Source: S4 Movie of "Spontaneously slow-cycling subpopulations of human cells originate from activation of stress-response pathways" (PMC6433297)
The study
The authors use single-cell time-lapse imaging and RNA sequencing in MCF10A cells, an immortalized, non-transformed human epithelial line, to ask why some cells in a population cycle more slowly than others, and how cell-cycle state relates to a cell's response to stress.

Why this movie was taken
It belongs to a set comparing wild-type cells with p21−/− cells, which lack the CDK inhibitor p21, under control and stress conditions. These are p21−/− cells treated with 1 μM ganetespib, used to cause unfolded protein stress, from the start of the movie. The cells express DHB-mVenus, a CDK2 activity sensor (apparently the single greyscale channel shown): activity is read as the ratio of cytoplasmic to nuclear signal, so a nucleus darker than its cytoplasm means higher activity. One panel; wide-field, 10× objective, one frame every 12 min. The caption says 50 h; the printed clock in this file runs from 0.2 to 36 h. No scale bar is given.

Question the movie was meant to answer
What happens over time to cells lacking p21 after the drug is added, in shape, number, division, sensor signal and fate?

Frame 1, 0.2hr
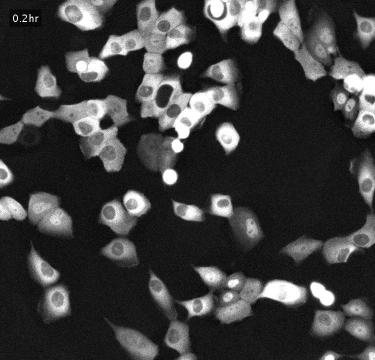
These are MCF10A breast epithelial cells growing as small, loosely joined islands with spread single cells between them. DHB-mVenus is a CDK2 substrate fragment: with CDK2 low, after mitosis, it stays in the nucleus, and as cyclin E/A-CDK2 activity climbs through G1, S and G2, phosphorylation drives it into the cytoplasm. p21 normally restrains CDK2, letting a stressed cell pause or enter quiescence. These cells lack that brake. Ganetespib inhibits the chaperone HSP90, so client proteins, including many kinases, misfold and are degraded. The movie therefore asks how cells cope with proteotoxic stress when they cannot use p21 to stop.

At 0.2 h the drug has barely had time to act, so this is close to a baseline: an asynchronous, mostly cycling population. Many cells have nuclei darker than their cytoplasm, indicating active CDK2, to differing degrees. A minority have sensor-filled nuclei, including small neighbouring cells low in the field that are probably recently born sisters with low CDK2. Several compact, intensely bright round cells, one a doublet, could be in mitosis or dying; one frame cannot separate these. Overall brightness varies with reporter expression and cell thickness, so only the nuclear-cytoplasmic contrast reports CDK2. The background-dark oval within one island is probably a vacuole or gap rather than a nucleus.

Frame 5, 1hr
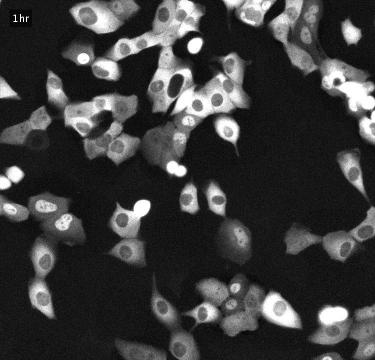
Cells are still entering and completing mitosis during the first hour, so ganetespib has not yet visibly stopped division. These cells were probably already in G2 or M when the drug arrived.

The round cell below the large faint cell divides into two around 0.8 h, and a cell at the field's left margin loses its CDK2-high interphase look, rounds by 0.6 h and is a pair by 1 h. A bright cell in the left-centre rounds up, probably entering mitosis. The two compact cells beside the bright island were newborn daughters: they flatten within about half an hour and their nuclei fill with DHB-mVenus. Another adjacent pair to the left gains the same nuclear signal. As mitotic cyclins are destroyed, phosphatases probably dephosphorylate the sensor and it returns to the nucleus, so these cells start G1 with low CDK2.

Most other cells keep sensor-poor nuclei. The single rounded cell above the central island has neither divided nor spread, leaving slow mitosis or death open.

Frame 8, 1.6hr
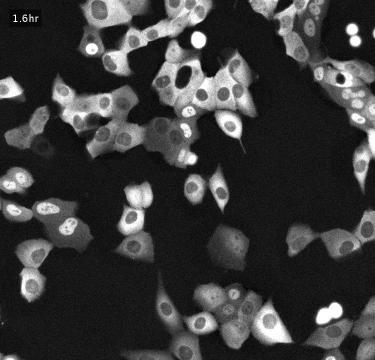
Mitosis is still running to completion about an hour and a half into HSP90 inhibition. The bright left-centre cell suspected of entering mitosis did so: it splits by 1.4 h, and its daughters are already spreading at 1.6 h. At the upper right, a cell that was still angular at 1 h is round at 1.2 h and two small spheres by 1.6 h, so spindle assembly and chromosome separation are not grossly delayed there.

Earlier daughters are entering G1. The left-margin pair flattens and its nuclei fill with DHB-mVenus, as do several spreading cells in the right-hand cluster. CDK2 therefore falls after mitosis without p21, as expected when cyclins are destroyed; p21's absence should matter later, in whether CDK2 rises again. The sisters below the large faint cell differ: one has spread with a sensor-filled nucleus, while the other stays round. That faint area now shows two sensor-poor nuclei, so it is binucleate or two cells.

The round cell above the central island still has not divided, an outlier that suggests mitotic arrest or death.

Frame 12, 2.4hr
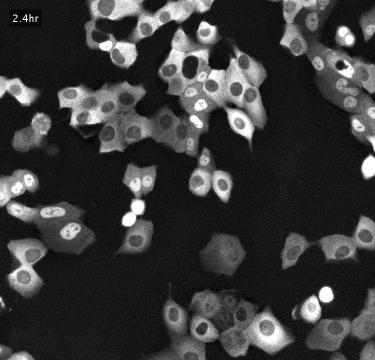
Cells are still entering and completing mitosis about two and a half hours into HSP90 inhibition, while a few CDK2-low cells are already raising CDK2. The angular, CDK2-high cell below the left-centre sisters begins rounding by 1.8 h and has split by 2.4 h, so its rounding and division fit within about 40 minutes. At the right margin, a spindle-shaped cell retracts into a bright ball, probably entering mitosis.

Recent daughters reset CDK2 to low: nuclei of the left-centre sisters and of the lagging sister below the faint cells fill with DHB-mVenus. Two sensor-rich nuclei also emerge beside the island's oval gap, probably from a division that stayed fairly flat. In contrast, the two small lower-island cells and the large faint cell above them, sensor-filled at 0.2 h, lose nuclear sensor: the ratio of nucleus to cytoplasm falls from about 3-4 to 1.1-1.5, so their CDK2 is probably climbing.

Two rounded cells prove to be alive. The outlier above the central island re-spreads undivided from 1.8 h, and one of the two adjoining round cells at lower right re-spreads by 2.2 h; each shows one sensor-poor nucleus. Slippage out of mitosis is possible, but temporary rounding in interphase fits their high CDK2 better. No cell has yet broken up.

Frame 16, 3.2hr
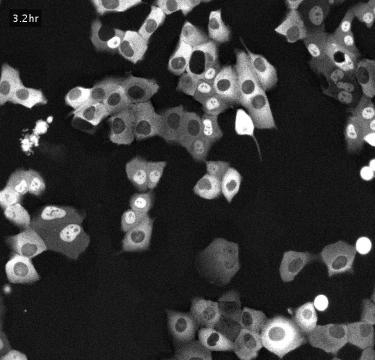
The first clear deaths appear, while other cells keep dividing. Two neighbouring cells left of the main island, already rounded and granular at 2.4 h, collapse in sequence: the upper one shrinks and blebs by 2.6 h, the lower one by 3 h, leaving clusters of bright fragments. This looks like apoptosis. With two cells and no untreated comparison, HSP90 inhibition cannot be separated from background death, and their CDK2 state was unreadable beforehand.

The right-margin ball was indeed mitotic: it is two spheres by 3.2 h. A CDK2-high cell in the right-hand chain rounds by 2.8 h, and the tailed cell below the central island loses its nuclear outline at 3.2 h, so both are probably entering mitosis. The left-centre and upper-right daughters spread, and DHB-mVenus refills their nuclei. The small cell above the central pair instead loses nuclear contrast, possibly CDK2 rising again. One round cell at lower right has stayed undivided throughout.

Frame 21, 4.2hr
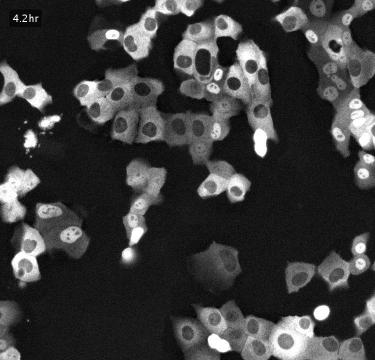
Cells that were already CDK2-high are still passing through mitosis around four hours into HSP90 inhibition. The tailed cell was indeed mitotic: it retracts its process, is round by 3.6 h and splits by 4 h, about 50 minutes after losing its nuclear outline. The lowest cell of the left-centre chain rounds and divides by 4.2 h, and a lower-island cell loses its nuclear boundary at 3.6 h and is two-lobed by 4.2 h. The round right-hand cell splits at 3.4 h. Its daughters, like the right-margin pair, have sensor-filled nuclei by 4.2 h.

Some G1 cells now appear to be rebuilding CDK2 activity: DHB-mVenus drops toward cytoplasmic level in the nuclei of the upper chain pair, and the small central cell's trend continues. This fits re-entry without p21's restraint, though changing cell thickness could flatten contrast. The two large faint left cells stay CDK2-low, so losing p21 does not force uniform activation. The round lower-right cell remains undivided, and no new death is evident.

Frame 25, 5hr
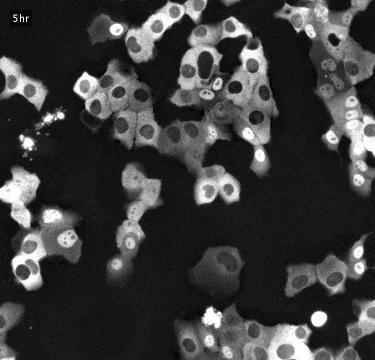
Division and death now occur side by side in the lower island, almost five hours into HSP90 inhibition. Its two-lobed cell was indeed mitotic: it separates by 4.4 h, and by 5 h its daughters have flattened with DHB-mVenus-filled nuclei. Their neighbour, still spread with an intact nucleus at 4.2 h, collapses into a blebbing mass within 12 minutes. This is probably apoptosis from interphase rather than failed mitosis. The tailed cell's daughters and the lowest left-centre pair also enter G1 with low CDK2.

The small cell above the central pair supports renewed CDK2 activation: its nucleus, near cytoplasmic level at 4.2 h, is now darker than its cytoplasm. A cell below the oval gap shows the same change. Other recent daughters remain CDK2-low, so timing varies even without p21.

In a lower-left cell, a sensor-free round space enlarges and presses the nucleus into a crescent, probably a growing vacuole. The upper of the two faint left cells brightens and loses nuclear clarity at 5 h; its fate is unclear.

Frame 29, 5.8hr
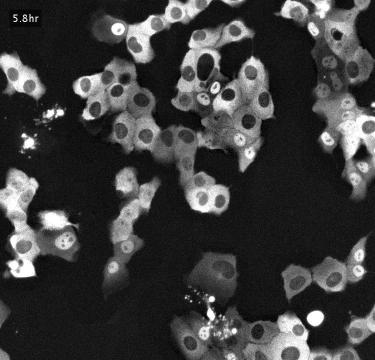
Cell death is spreading while some G1 cells keep rebuilding CDK2. The lower-island cell goes from blebbing to dispersal within 12 minutes: by 5.2 h it has broken into rounded bodies that scatter over its neighbours, supporting apoptosis.

Two lower-left cells also change abruptly. The formerly faint one, whose nucleus was sensor-filled, turns granular at 5.2 h and contracts into a bright, spiky mass by 5.8 h, so it is probably dying. Its vacuolated neighbour loses its nuclear outline around 5.4 h and pulls in to an angular body with round clear spaces; this could be early death or slow rounding for mitosis. A cell at the upper right edge brightens and contracts too, its fate less clear. Death may therefore strike both CDK2-low cells and, as in the lower island, CDK2-high ones, although drug causation remains unproven.

The cell bridging the central island to the bright pair below develops a nucleus darker than its cytoplasm, and nuclei in the left-margin cluster become slightly darker, consistent with rising CDK2. No new division is clearly completed, perhaps an early slowing. The round lower-right cell persists.

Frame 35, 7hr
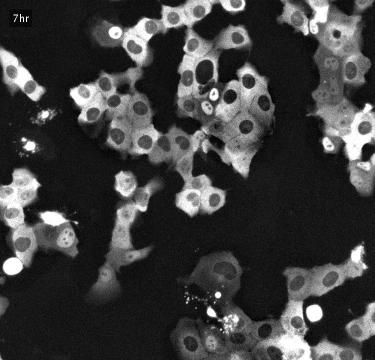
Several recently CDK2-low cells now appear to be rebuilding CDK2 activity, while death continues and no division is clearly completed. In the lowest left-centre daughters, the lower edge of the central island and parts of the right-hand cluster, nuclear DHB-mVenus falls toward the cytoplasmic level. This fits G1 progression without p21, although the island cells lose contrast within about half an hour as they change shape. The pair beside the oval gap stays CDK2-low.

In the right-hand G1 pair, the upper daughter contracts abruptly by 6.2 h and becomes a bright, blebbed mass: probable death soon after mitosis. A granular cell at the central island's left edge retracts, opening a gap, and by 7 h is a small lobed body whose fate is open. A bright lower-island cell loses its nuclear outline only at 7 h, so its fate is open too.

The vacuolated lower-left cell draws in and rounds up from about 6.4 h, and its clear spaces disappear. A smooth, bright ball with no nuclear outline fits mitosis better than the granular collapse of its dying neighbours, but it has not divided.

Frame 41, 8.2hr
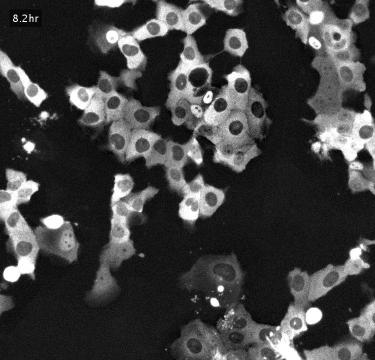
HSP90-inhibited cells are dying by apoptosis, G1 survivors continue raising CDK2, and one late division succeeds. The rounded lower-left cell stays a single smooth ball until 7.8 h and splits into two by 8 h, roughly an hour and a half after rounding, against well under an hour for earlier mitoses. A cell can thus still pass through mitosis eight hours into treatment, but slowly.

The bright lower-island cell whose fate was open is granular by 7.4 h and sheds fragments over the next 40 minutes. In the right-hand cluster, a small cell with a DHB-mVenus-filled nucleus, hence low CDK2, collapses into a blebbing mass by 7.8 h. Low CDK2 therefore does not guarantee survival, though drug causation remains unproven.

Nuclear DHB-mVenus falls to or below cytoplasmic level in left-centre chain cells and a lower-island daughter. In the broad faint area of the right-hand column, three nuclei lose their sensor together, as expected if they share one cytoplasm and one level of CDK2. The pair beside the oval gap remains CDK2-low, so some G1 cells still wait. The retracted cell at the central island's left edge remains intact.

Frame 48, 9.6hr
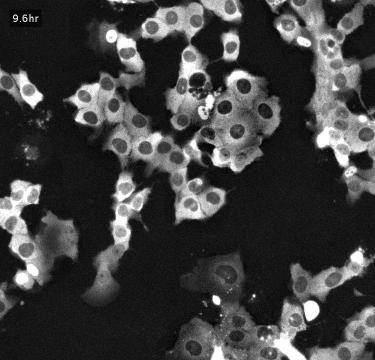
The surviving cells remain spread and no cell enters mitosis, while the late lower-left division ends normally. Its two daughters settle by 9.4-9.8 h as cells with intensely DHB-mVenus-filled oval nuclei and dimmer cytoplasm, so CDK2 has fallen and they start G1 as earlier daughters did.

Some CDK2-low G1 cells die. Beside the oval gap, the upper cell of the pair with sensor-filled nuclei shrinks around 9 h and breaks into bright blebs by 9.4 h, probably apoptosis; the lower one stays CDK2-low. Nuclei in the left-centre group and the column below it become more distinctly sensor-poor, consistent with CDK2 still rising without p21. HSP90 inhibition may be blocking the step from S/G2 into M.

The contracted lower-left corpse swells to a sphere at 8.8 h and then fades over its neighbour by 9.6 h without showing a nucleus. The two earliest corpses dim between 8.4 and 9 h. Failing membranes releasing soluble sensor probably explain all three. The neighbour beneath, long CDK2-low, now has a nucleus level with its cytoplasm, so its CDK2 is probably rising.

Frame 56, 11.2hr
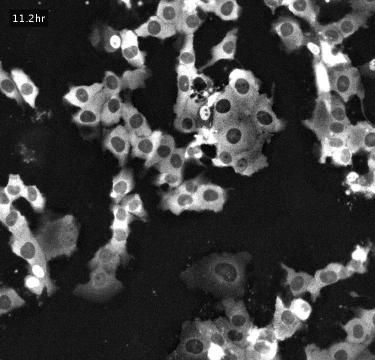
HSP90-inhibited cells keep dying, in either CDK2 state, while survivors remain spread and no division is clearly completed. At the central island's left edge, a cell whose nucleus was still distinctly sensor-poor (CDK2-high) at 11 h has become a bright, lumpy mass 12 minutes later. At the bottom of the right-hand cluster, a cell with little nuclear contrast stays spread until 10.6 h and is blebbing by 11 h. Both are probably apoptotic.

In the right-hand column, the vacuolated cell and the broad, faint, many-nucleated area below it turn bright and granular together from 9.6-9.8 h. By 10.6 h the first is a dense upper mass and the second an elongated strip, exposing their neighbours. Neither forms a mitotic sphere, so stress-induced retraction or early death fits better.

The last cell of the oval-gap pair keeps a DHB-mVenus-filled nucleus, as do the two lower-left daughters, so a few p21−/− cells still hold CDK2 low for hours after mitosis. The persistent round lower-right cell dims and shows internal structure, perhaps re-spreading. Most other cells keep sensor-poor nuclei without dividing, so a block before M remains plausible.

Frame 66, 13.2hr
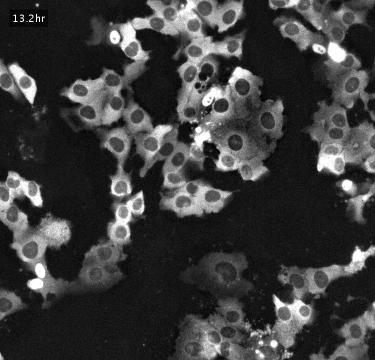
Ganetespib-treated cells keep dying while others contract and re-spread without dividing. In the lower island, a bright cell still showing a nucleus at 11.2 h turns lumpy by 11.8 h and is scattered fragments by 12.2 h, consistent with apoptosis. The contracted strip in the right-hand column becomes a smooth sphere by 11.8 h, then leaves only a hazy, nucleus-free patch by 12.2 h. Membrane rupture and sensor loss probably explain this, though detachment is possible. The faint cell at lower left, whose nucleus had come level with its cytoplasm, contracts between 12.8 and 13.2 h into a granular body, perhaps beginning to die.

The persistent round lower-right cell does re-spread, showing one sensor-poor nucleus, so long rounding was neither death nor completed mitosis. Above the central island, a cell briefly contracts with its nucleus visible, then re-extends: a change in adhesion or contractility, not division. Most survivors remain CDK2-high and no mitosis is clearly completed, which still fits a block before M. Missing p21 could explain why CDK2 stays on under stress, but nothing here tests that, and the last oval-gap cell and the lower-left daughters remain CDK2-low.

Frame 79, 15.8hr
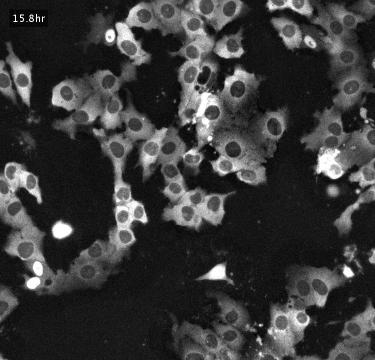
HSP90-inhibited cells contract and die without going through a visible division. The broad, faint cell above the lower island still has a sensor-poor nucleus, hence active CDK2, at 13.6 h. By 14 h it is granular with no nuclear outline, by 14.6 h it has pulled in, leaving ragged processes, and it ends as a dense angular body. The faint cell at lower left follows the same course to a compact ball. Neither fragments, so these are probably deaths by collapse, but reversible retraction remains possible.

At the end of the lower-right chain, the surviving sister of the G1 daughter that died near 6 h still shows a nucleus at 13 h and collapses by 13.4 h beside that corpse; the old corpse then breaks into fading bubbles. In the right-hand cluster, a cell with a visible nucleus at 15.4 h is heavily blebbed 24 minutes later. The last cell of the oval-gap pair contracts by 14.6 h, having kept a DHB-mVenus-filled nucleus to 14 h, so it died without raising CDK2.

Most spread survivors keep sensor-poor nuclei without entering mitosis, consistent with CDK2 activity persisting behind a pre-mitotic block. The two lower-left daughters instead remain CDK2-low, their sensor-filled nuclei standing out from thin cytoplasm.

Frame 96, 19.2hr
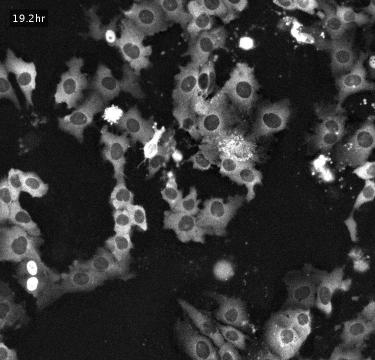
HSP90-inhibited cells now die more often, straight from interphase and mostly with CDK2 still active, and no division is visible. The broad cell in the lower central island keeps a distinctly sensor-poor nucleus through 18.6 h, then becomes a granular, blebbing mass by 19.2 h. The cell beside the upper island, also sensor-poor, blebs by 16.4 h and shrinks to a compact ball. Similar collapses strike the left-centre group and the upper right, where a cell contracts by 18.6 h and fragments. All look apoptotic. CDK2 activity thus fails to protect these cells, although the movie cannot show that lacking p21 kills them.

Two earlier contracted bodies do not recover. The lower-left ball fades to haze by 17 h, and the angular one becomes spherical by 17 h and is hazy by 19.2 h. Membrane rupture or detachment probably explains this, favouring death over reversible retraction.

Most remaining spread cells keep sensor-poor nuclei, still consistent with a pre-mitotic block. A minority stay CDK2-low: the lower-left daughters, now flat with DHB-mVenus-filled nuclei more than 11 h after their division, and single cells at upper left and upper right. Something other than p21 must be holding CDK2 down in them.

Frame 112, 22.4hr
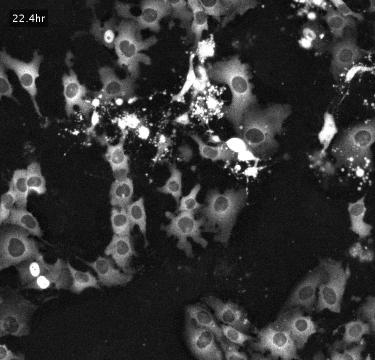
HSP90-inhibited cells now die as a local wave: adjoining cells collapse one after another, and still none visibly divides. In the central island, the upper cells blister and retract from 19.8 h, becoming dense, drawn-out bodies by 21.4 h. The cell beside them keeps a clearly sensor-poor nucleus at 21.4 h, is a bright contracted mass by 21.8 h and has broken into fragments by 22.4 h. The granular cell below condenses, and its two lower neighbours follow. At least three left-centre cells go the same way between 20.4 and 21.8 h.

Apoptosis with active CDK2 therefore continues, fast once begun. The clustering may reflect related cells reaching the same damage limit, or lost contacts and local signals from dying neighbours; the movie cannot separate these.

Two earlier rounded bodies fade by about 20.8 h, supporting rupture or detachment after death. The left chains and lower groups stay spread with sensor-poor nuclei, and the few CDK2-low cells persist too, so sensitivity still varies widely among p21−/− cells.

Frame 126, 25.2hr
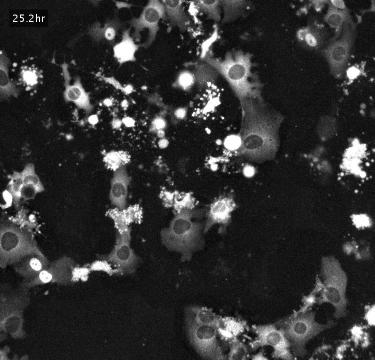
HSP90-inhibited cells now die in groups that had held out until 22.4 h, so their resistance was a delay. In the left-centre chain, the top cell contracts but keeps a visible nucleus until 24.2 h, then blebs by 24.8 h. Two cells mid-chain collapse abruptly between 24.8 and 25.2 h. In the lower central island, the upper cell blebs by 24.2 h and its two neighbours follow by 25.2 h. The broad right-hand cell collapses by 24.8 h. Most had sensor-poor nuclei and none visibly divided, so death again strikes from interphase with CDK2 active, probably by apoptosis once unrelieved protein damage crosses a threshold.

A chain cell lying between collapsed neighbours stays spread, and an island cell fills in its ragged edges beside dying ones, so contact with dying cells is not sufficient to kill. Variable damage or apoptotic readiness is a likelier cause. In the central island, one drawn-out corpse rounds while its neighbour fades to haze, consistent with late membrane rupture.

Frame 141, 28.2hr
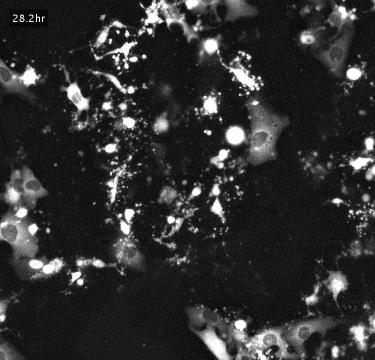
The holdouts are now dying one by one, mostly from interphase with CDK2 active and with no visible division. Two cells spared earlier beside dying neighbours only lasted a little longer: the chain cell keeps its nucleus at 25.8 h and is a collapsed mass by 26.2 h, and the island cell keeps a sensor-poor nucleus at 26.2 h but is blebbing at 26.6 h. A neighbour effect is therefore possible again, though the delays also suit cells crossing a damage threshold at different times. The upper island cell, CDK2-high at 26.2 h, blebs by 26.6 h, yet the broad cell touching it stays spread. At lower right, a cell instead shrinks raggedly over more than two hours.

Cells that had held CDK2 low also succumb. One lower-left daughter, flat with a DHB-mVenus-filled nucleus for some 18 h, blebs at 28.2 h beside its still intact sister, and the upper-left cell keeps a sensor-filled nucleus to 27.2 h and has collapsed by 27.6 h. Low CDK2 may delay death but does not prevent it.

Some rounded corpses fade to haze within about half an hour, while one beside the broad cell swells, probably secondary necrosis: late membrane failure lets water in, then sensor out. The few other spread survivors mostly keep sensor-poor nuclei.

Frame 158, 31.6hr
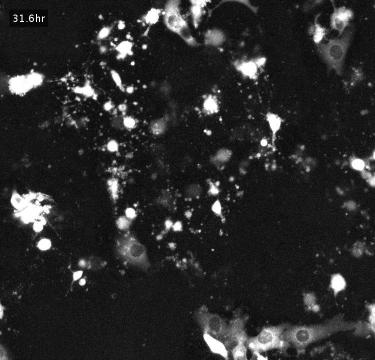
HSP90-inhibited holdouts keep dying from interphase, most with CDK2 still active, and with no visible division. The broad right-hand cell, spread with a sensor-poor nucleus at 28.2 h, is granular and contracted by 28.8 h and a dense body by 30.4 h. At the left margin, one cell narrows while its sensor-poor nucleus persists to 29.8 h, then collapses by 30.4 h; the cell above it follows by 31 h, and a third is reduced to a small ring-shaped remnant by 31.6 h. The upper left-margin cell goes from clear nucleus to blebs between 30.4 and 31 h. Gradual retraction followed by abrupt collapse fits accumulating damage that finally triggers apoptosis, although the left-margin sequence again allows a neighbour effect.

The last clear CDK2-low cells go too: the remaining lower-left daughter collapses by 29.4 h, and the upper-right cell with a DHB-mVenus-filled nucleus by 30.8 h.

The large round corpse stays bright until 30 h and is a faint ghost 12 minutes later, so its membrane probably ruptured rather than the body floating off. A few spread cells, mainly in the lower island, still have sensor-poor nuclei, so susceptibility remains uneven without p21.

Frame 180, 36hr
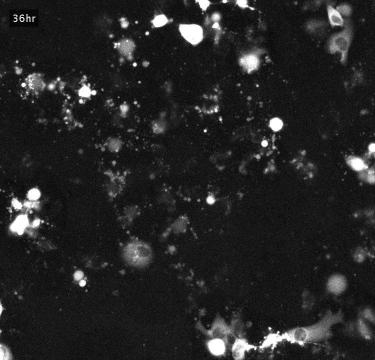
By 36 h almost none of the p21−/− cells remain spread, and the last holdouts are dying or retracting without any visible division. In the lower group, one cell keeps a sensor-poor nucleus, hence active CDK2, at 33.8 h and is a blebbing mass by 34.6 h, probably apoptotic. The top-edge cell narrows with its nucleus still visible at 35.2 h, then is a smooth, bright, angular body at 36 h; its fate is open. The isolated cell left of centre instead draws in its corners and rounds slowly, its nucleus still visible, suggesting failing adhesion or early swelling.

Older corpses follow at different rates: the lower-right ball swells and dims gradually, fitting secondary necrosis, while a central body bright at 33.8 h is scattered debris by 34.6 h.

The long lower cell and two at upper right keep sensor-poor nuclei while retracting. Without p21, CDK2 thus stays active under HSP90 inhibition, but the sensor cannot separate S from G2, so where cells stall remains inferred. Only comparison with wild type could show whether p21 would protect them.

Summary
These p21−/− MCF10A cells begin as an asynchronous, mostly cycling population, and DHB-mVenus moves from nucleus to cytoplasm as CDK2 activity rises. During the first 5 h of ganetespib, cells still round, divide within roughly an hour and start G1 with sensor-filled nuclei. CDK2 therefore falls after mitosis without p21. From about 2 h a few CDK2-low cells, and over about 4–11 h many daughters, regain sensor-poor nuclei, consistent with CDK2 rising again. Yet only one division is seen after about 5 h: a lower-left cell that stayed rounded for about an hour and a half, split at 8 h and gave two daughters that kept CDK2 low.

HSP90 inhibition probably removes client proteins needed to complete the cycle, while no p21 is available to restrain CDK2. Scattered deaths start near 2.6 h. From about 19 h, spread cells with active CDK2 collapse, bleb and fragment in increasing numbers, in a local wave at 20–22 h and then group by group. A CDK2-low minority dies too, some of it only at 27–31 h. Older corpses fade, probably as membranes rupture. By 36 h, debris dominates and only a few retracting cells keep a visible nucleus.

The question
The cells first divide, then stay spread with mostly sensor-poor nuclei, later retract, and nearly all die by 36 h. Division is common to about 5 h and last seen at 8 h. The area covered by cells rises from about 0.32 of the field to 0.40 at 14–18 h, then falls to about 0.13, part of it debris. Fate, shape and sensor trend are answered clearly for this field, but number only roughly, because cells enter and leave it.

Companion movies help, with one field each and unequal starting density. Untreated p21−/− cells spread from about 0.06 to 0.27 of their field over 36 h. Wild-type cells on ganetespib hold near 0.25–0.29, with many sensor-filled nuclei and some deaths. The late mass death thus needs the drug and is far worse here than in wild type, as expected if p21 lets stressed cells wait with CDK2 low. This does not show that persistent CDK2 activity itself kills, nor that the drug caused the earliest deaths. Apoptosis is inferred from shape.

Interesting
1. CDK2 rises almost without mitosis. Cells may stall in S or G2, perhaps because HSP90 clients such as CDK1 are lost: in tumour lines ganetespib lowers CDK1 protein and arrests cells in G2/M (PMC12026307, PMC4669753). I am fairly confident of the pattern but not of the arrest point. EdU, DNA content, cyclin B1 and a geminin reporter would place it, and a CDK2 inhibitor would test whether sensor export still reports CDK2.

2. A few p21−/− cells hold CDK2 low for many hours: both daughters of the 8 h division until about 28–29 h, one upper-left cell to 27.2 h and one upper-right cell past 30 h. They outlast many CDK2-high neighbours. In another epithelial line, cells without p21 still arrest in G1 after serum withdrawal (PMC5364389), and CDK4 and CDK6 depend on the HSP90-Cdc37 system (PMC5681435), so p27 or lost CDK4/6 activity could be responsible. I am confident of the sensor state, less of a survival benefit. Live p27 and CDK4/6 reporters with survival curves by CDK2 state would test it.

3. Some rounded cells re-spread undivided, including one that stayed round until about 11 h. Each returned with a single sensor-poor nucleus, whereas dividing cells refilled theirs, so reversible rounding in interphase is likelier than mitotic slippage. An H2B marker with focal-adhesion imaging would settle it. The clustering of deaths at 20–22 h is another open point; lineage tracking and statistics against shuffled death times would test it.

